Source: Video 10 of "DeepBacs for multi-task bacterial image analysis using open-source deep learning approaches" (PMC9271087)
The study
The authors train existing deep learning networks on bacterial microscopy images for several tasks: segmentation, object detection, denoising, artificial labelling and prediction of super-resolution images.

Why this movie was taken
It belongs to the artificial labelling part. A network (fnet, 2D) was trained on pairs of bright field images and super-resolution PAINT images of fixed E. coli with Nile Red-stained membranes, then applied to a bright field time series of live E. coli. Single panel: grey is bright field; the orange-red overlay is taken to be the network's predicted membrane signal (no colour key is printed). It is computed from bright field, not recorded fluorescence. The printed clock runs from 1 to 80 min over 80 frames, about 1 min apart. Scale bar 2 µm. The series is probably the paper's MG1655 one, with cells under agarose pads and no drug, but strain and conditions are not stated for this movie.

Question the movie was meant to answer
What membrane signal does the network predict in live cells, where does it lie relative to the bright field cells, and how do both look over time?

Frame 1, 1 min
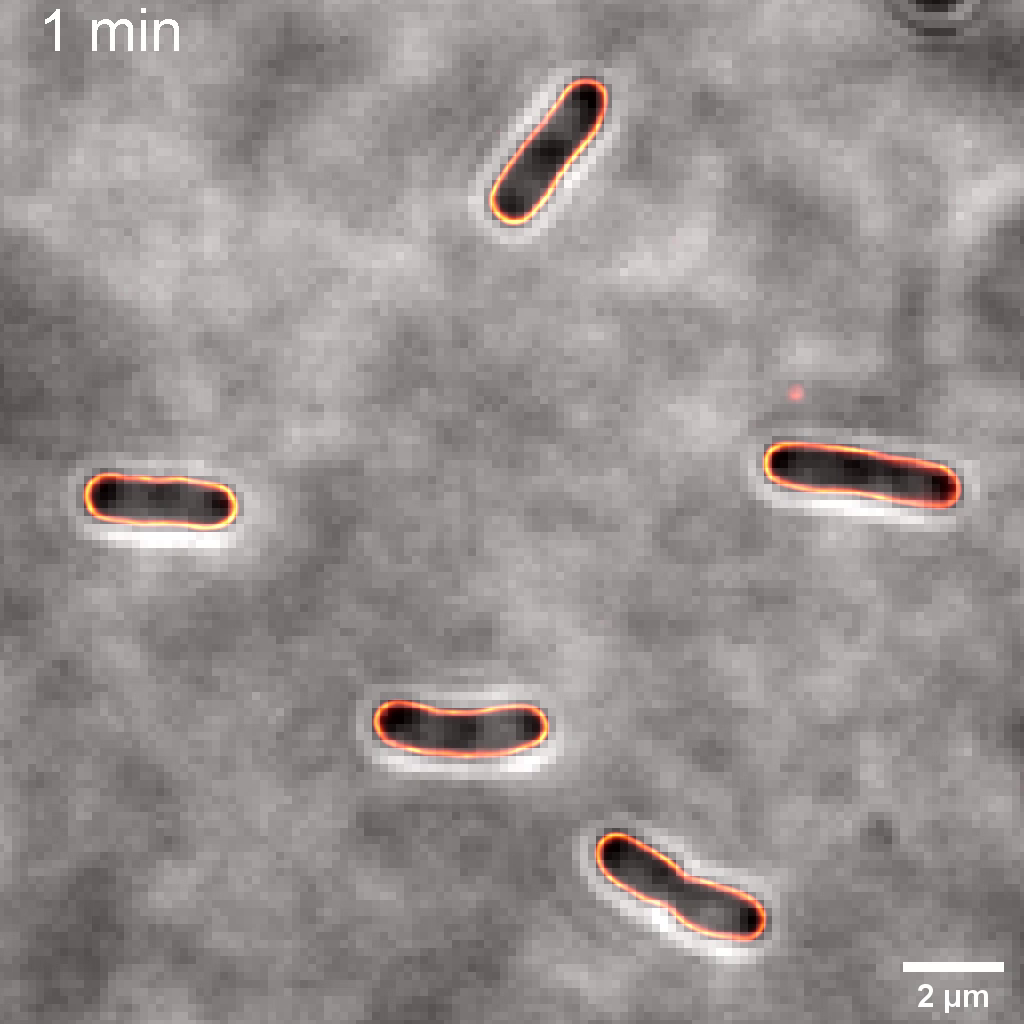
Five separate E. coli rods, each about 3 to 4 µm long and 1 µm wide, lie in one plane. They stand out in bright field because their dense, protein-rich cytoplasm refracts light differently from the surroundings. Each cell is bounded by an inner membrane, a thin peptidoglycan wall and an outer membrane, too close together to separate here. In growing E. coli, new wall and membrane are inserted along the side walls, so the rod lengthens at nearly constant width. FtsZ then assembles at midcell and recruits the machinery that builds the septum and pulls the envelope inward.

The cells appear to be at different cycle stages. The lowest one is constricting at midcell, with the predicted membrane bending inward on both sides but not crossing it, so the daughters still look joined. The cell on the left has at most a slight waist, and the middle one is curved. Darker poles and paler interior patches may reflect cytoplasm and nucleoids, though focus could contribute.

The network draws a closed membrane contour just inside each bright halo, where an envelope should lie. An isolated predicted spot near the right-hand cell has no visible cell beneath it and is probably a false prediction. The series will test whether these contours follow growth and division, though one frame cannot show that the cells are growing.

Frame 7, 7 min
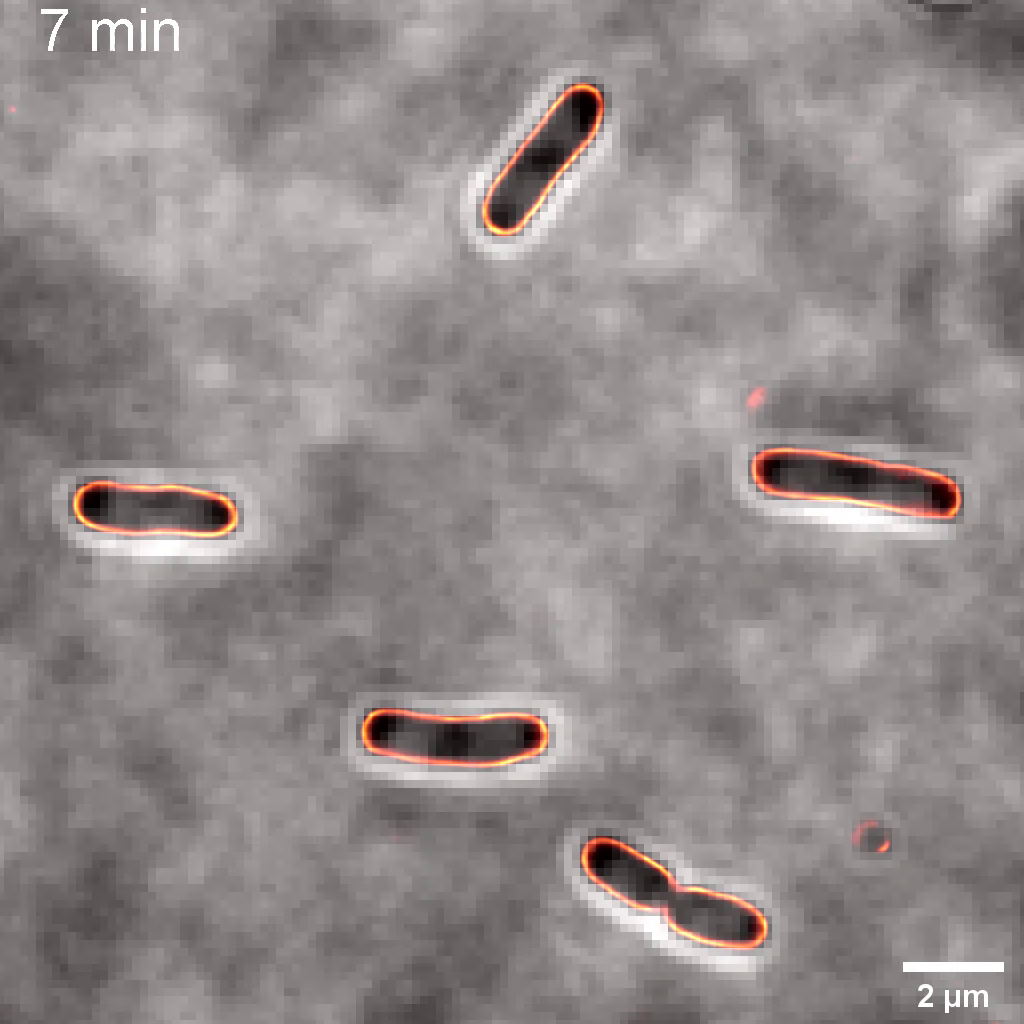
All five cells are growing, and the lowest is closing its septum. Each rod lengthens by roughly 5 to 8% in six minutes while its width barely changes, as expected if new envelope goes into the side walls. If growth is exponential, that rate implies a doubling time of about an hour, though the estimate is rough over so short a stretch.

In the lowest cell, the waist deepens gradually until the predicted membranes from the two sides almost meet. The septal machinery is probably adding peptidoglycan at the ring and drawing the membranes in with it. The neck is now too narrow at this bright field resolution to show whether the cytoplasm has sealed.

The middle cell keeps a dark midcell band between paler zones, perhaps cytoplasm between separated nucleoids. The network's contours follow this growth and constriction, but it also draws flickering arcs around a small speck beside the dividing cell, which is probably not a bacterium.

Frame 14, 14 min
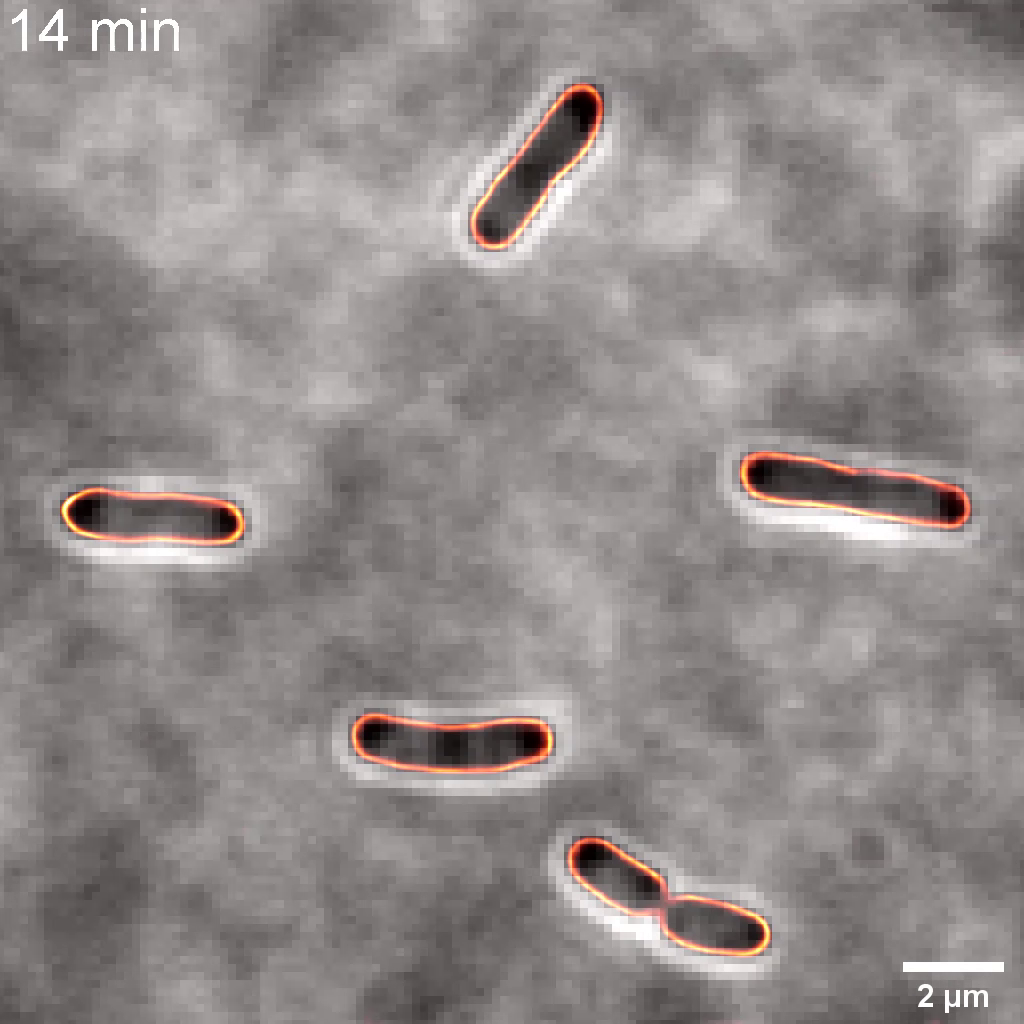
The lowest cell has nearly or fully finished its septum, while the other four keep elongating. At its midcell, the two predicted membranes converge from about 8 min, and faint signal spans the narrowing neck from then on, giving each half an almost closed, rounded end. Probably the FtsZ-directed machinery is completing the septal wall while amidases split the peptidoglycan shared by the new poles. The daughters still touch, and since the signal is inferred from bright field, it cannot prove that the cytoplasms are sealed.

All the cells, including the dividing pair, lengthen by roughly 8 to 10% in seven minutes at steady width, so constriction has not stopped growth and the doubling time of about an hour holds. The top cell shows a shallow waist and the right-hand cell a small, variable midcell notch, perhaps early constriction. The middle cell keeps its dark central band without a clear furrow.

The arcs around the speck vanish although the speck remains and does not grow, strengthening the case for a false prediction.

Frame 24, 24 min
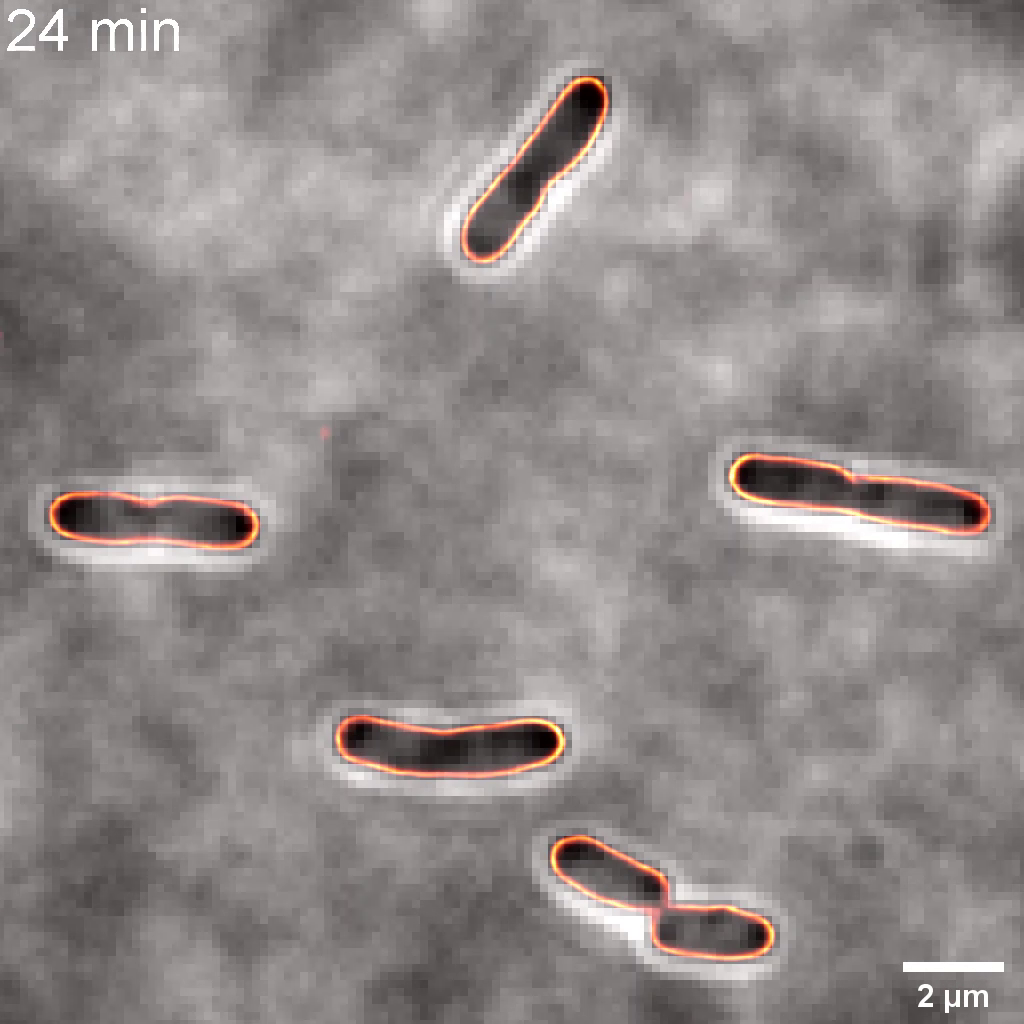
The lowest cell has probably finished dividing, and its two daughters now grow as separate rods. Each lengthens by about 12 to 14% in ten minutes, and they gradually pivot out of line at the shared neck, so their new poles lie offset, still touching. Two rods elongating against each other from a weak junction would buckle this way, which suggests that little shared wall remains. A last bridge too fine to resolve cannot be excluded.

The four other cells lengthen by a similar 12 to 15%, refining the doubling time to about 50 to 60 min. The right-hand cell's midcell notch now persists and deepens, the top cell's waist is clearer, and the left-hand cell has gained a notch, so all three have probably begun constricting. Their predicted furrows are deeper on one side, perhaps because the lopsided bright field halo biases the network. The middle cell's concave side sharpens into a kink without an opposing indentation, so curvature remains as likely as constriction; its dark central band has become less distinct.

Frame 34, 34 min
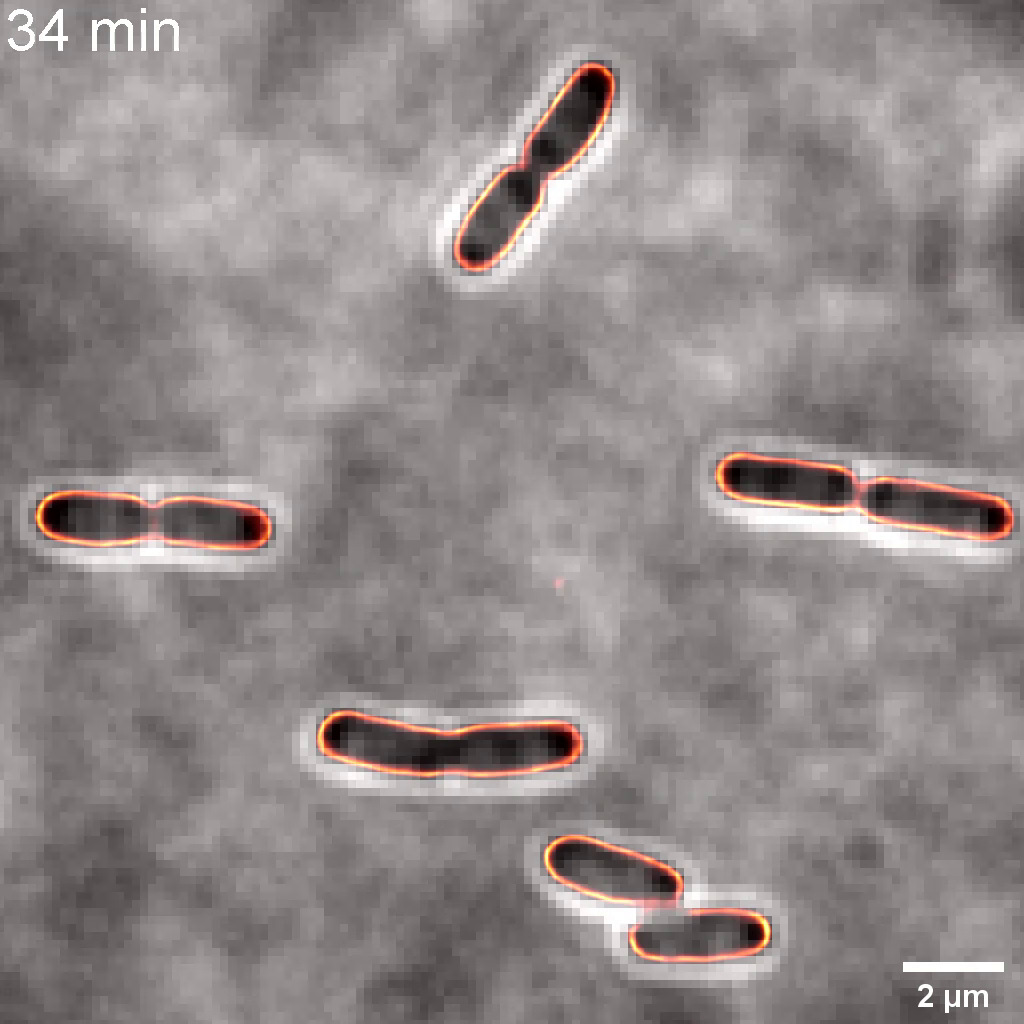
Three of the four undivided cells have carried constriction most or all of the way through, the right-hand one furthest. Its predicted membranes now close into two facing rounded poles with only a narrow link, so septation is probably complete or nearly so. The left-hand cell has a pale neck with faint predicted signal across it, while the top cell, now deeply pinched from both sides, keeps dark material through its neck, as if its septum were still open. The middle cell gains a slight notch opposite its kink, making early constriction more likely than curvature alone.

All still lengthen by about 11 to 16% in ten minutes. In the divided pair, the outer poles barely move; growth is taken up as the inner poles slide past each other, overlapping by roughly 1 µm, which argues against a rigid shared wall. Predicted signal between the sisters, and diffuse signal inside some dark poles, is probably network error rather than membrane.

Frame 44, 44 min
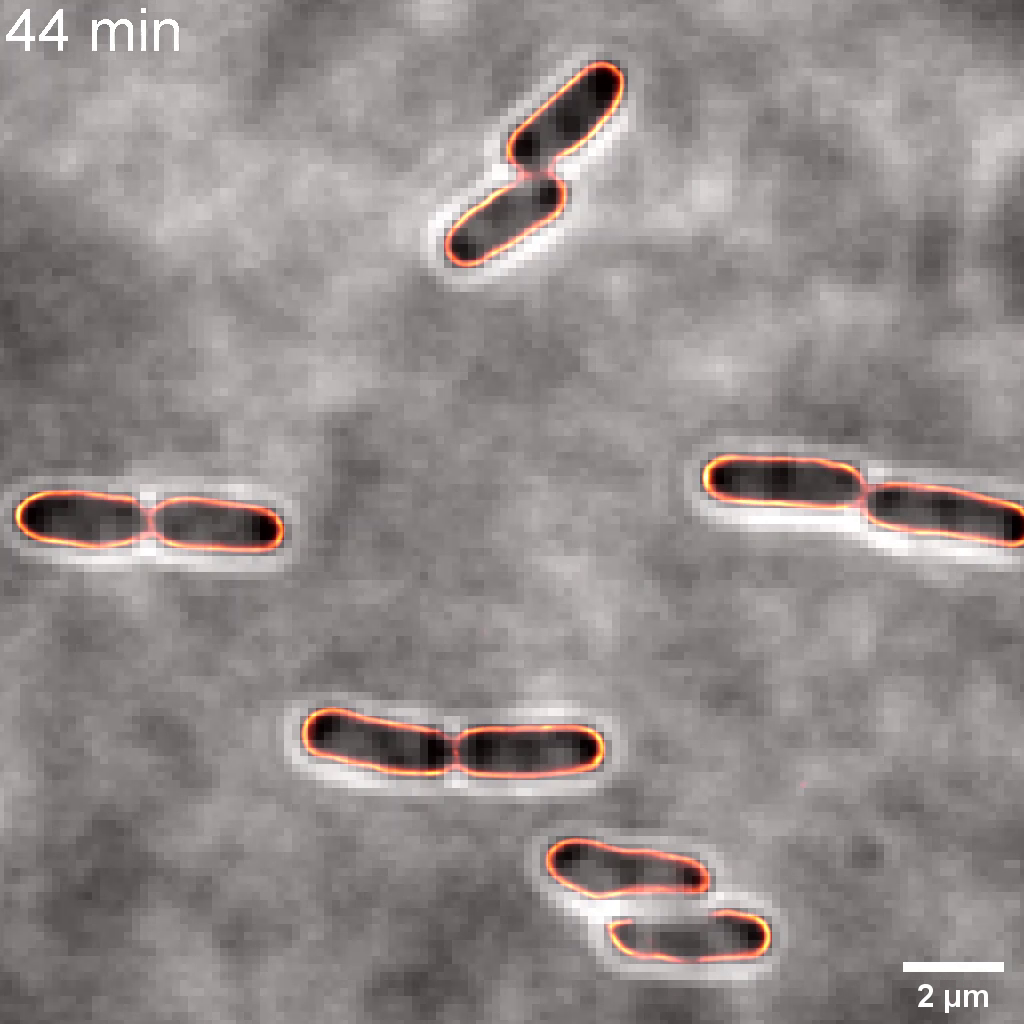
The top cell's daughters have come apart abruptly, while the middle cell has carried its septum nearly or fully to closure. Until 42 min the top pair grew in line through a narrowing neck, pushing its outer poles apart. A slight kink shows at 43 min; by 44 min the new poles have jumped sideways past each other and both outer poles have recoiled inward, by about 0.1 to 0.2 µm each. Elongation against resistance from the pad and adhesion probably stored compressive stress, released when amidases had thinned the shared wall enough to give way; in other work, stronger adhesion at old poles makes *E. coli* sisters push toward each other and favours such buckling (PMC5856753). Side-to-side attraction could add to the recoil. The lowest pair slid apart gradually, so its link may have weakened before much stress built up. The left and right pairs stay joined end to end, the right with a slight offset.

The middle cell goes from shallow notches to two facing predicted poles in ten minutes, confirming constriction at its kink.

Measurable cells lengthen by about 10 to 16%. The lowest sisters now overlap by roughly 2 µm; their broken, dented contours face a shared bright halo, so these are probably prediction errors, though an early waist in the upper sister remains possible.

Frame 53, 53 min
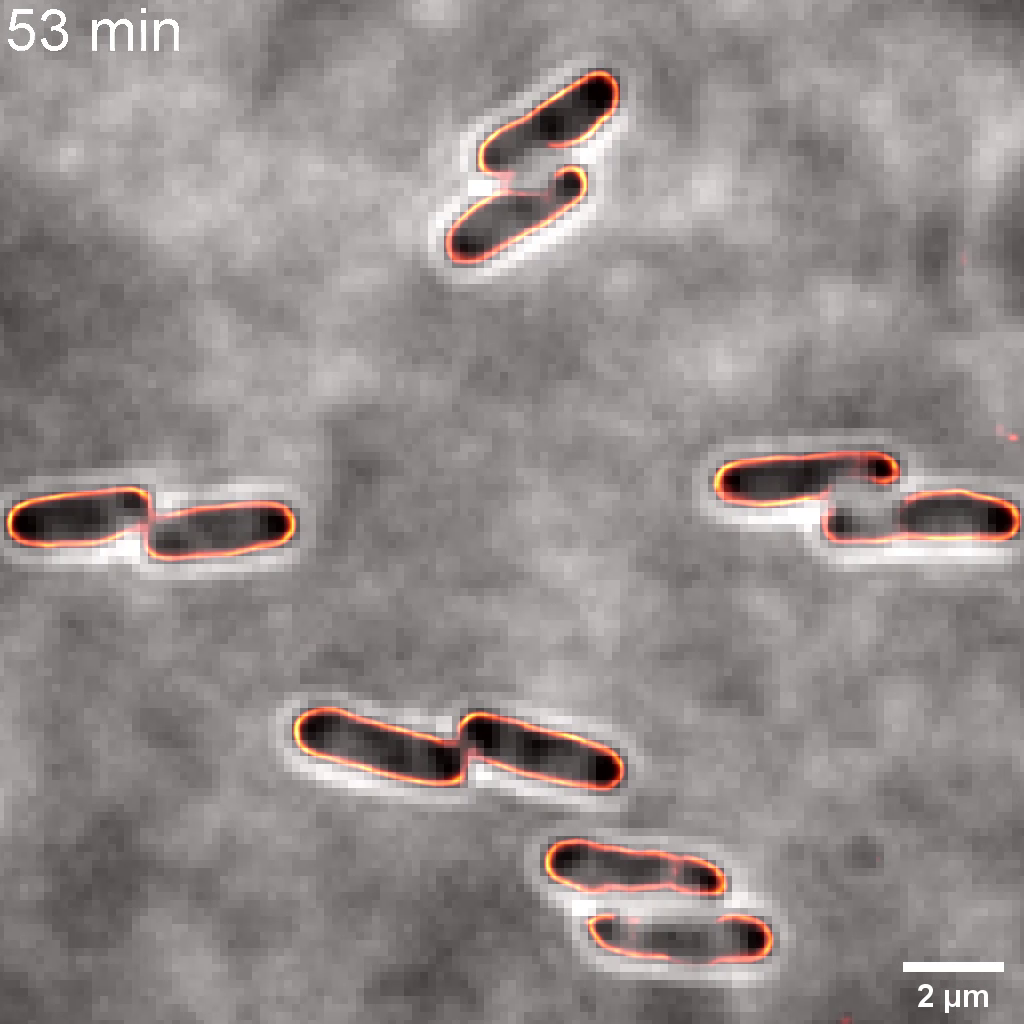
The right-hand, left-hand and middle sisters now buckle out of line as they elongate. The right pair goes fastest: its new poles slip past each other at 47 to 49 min and overlap by about 1.5 µm at 53 min. Both outer poles recoil inward, as expected if compression was released when the septal wall gave way, though side-to-side adhesion could also draw sisters together. The left and middle pairs instead pivot over several minutes into shallow zigzags whose new poles still touch at a corner, probably hinged on remaining envelope.

Sisters still lengthen by about 10 to 17% in nine minutes, so separation has not slowed growth. The top and lowest pairs keep sliding, the latter overlapping by about 2.7 µm.

Where sisters lie side by side, the network draws hooked poles and leaves gaps in the membrane, probably because their halos merge. The faint line across the upper lowest sister sits well off midcell, so it is unlikely to be a septum.

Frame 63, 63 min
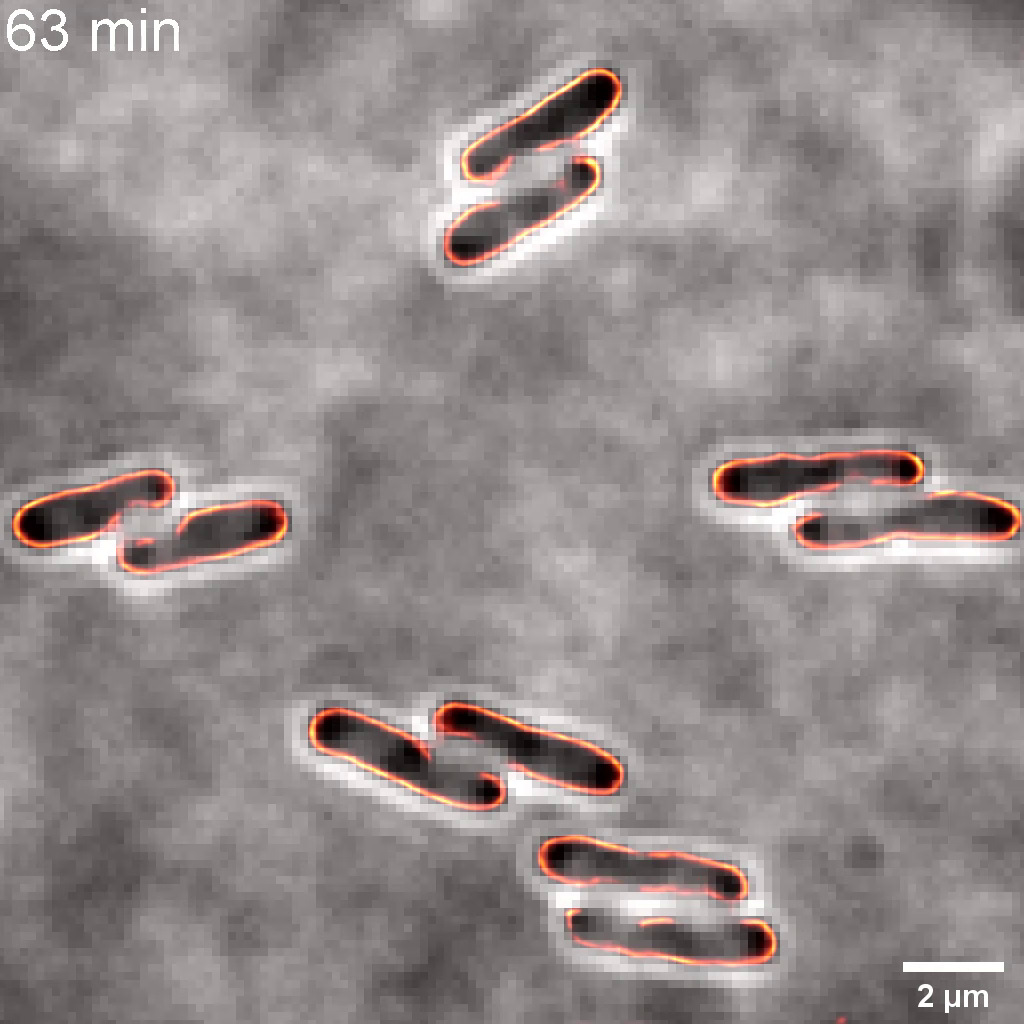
The left-hand and middle sisters have now slipped past each other, so all five pairs lie partly side by side. The left pair goes first: its new poles lose their corner contact at 54 to 57 min and then slide on to overlap by about 1.1 µm. Both its outer poles draw inward by about 0.1 to 0.2 µm although the sisters keep growing, which growth alone would not do. Probably some compression was released as the link gave way, or side-to-side adhesion drew the sisters together. The middle sisters stay in contact at a corner until about 56 min, slide free by 58 min and overlap by about 1.4 µm at 63 min. Their left outer pole shifts inward by about 0.25 µm while the right one barely moves, so that end may be less firmly held.

Cells lengthen by about 12 to 18% in ten minutes, consistent with doubling in about 50 min. The lowest sisters now reach roughly 4 µm and overlap by 3.6 µm. They may be nearing another division, but no paired furrow is convincing yet.

The faint line across the upper lowest sister vanishes, as expected of an error. The newly overlapping pairs lose predicted membrane only where they face each other, which strengthens the merged-halo explanation.

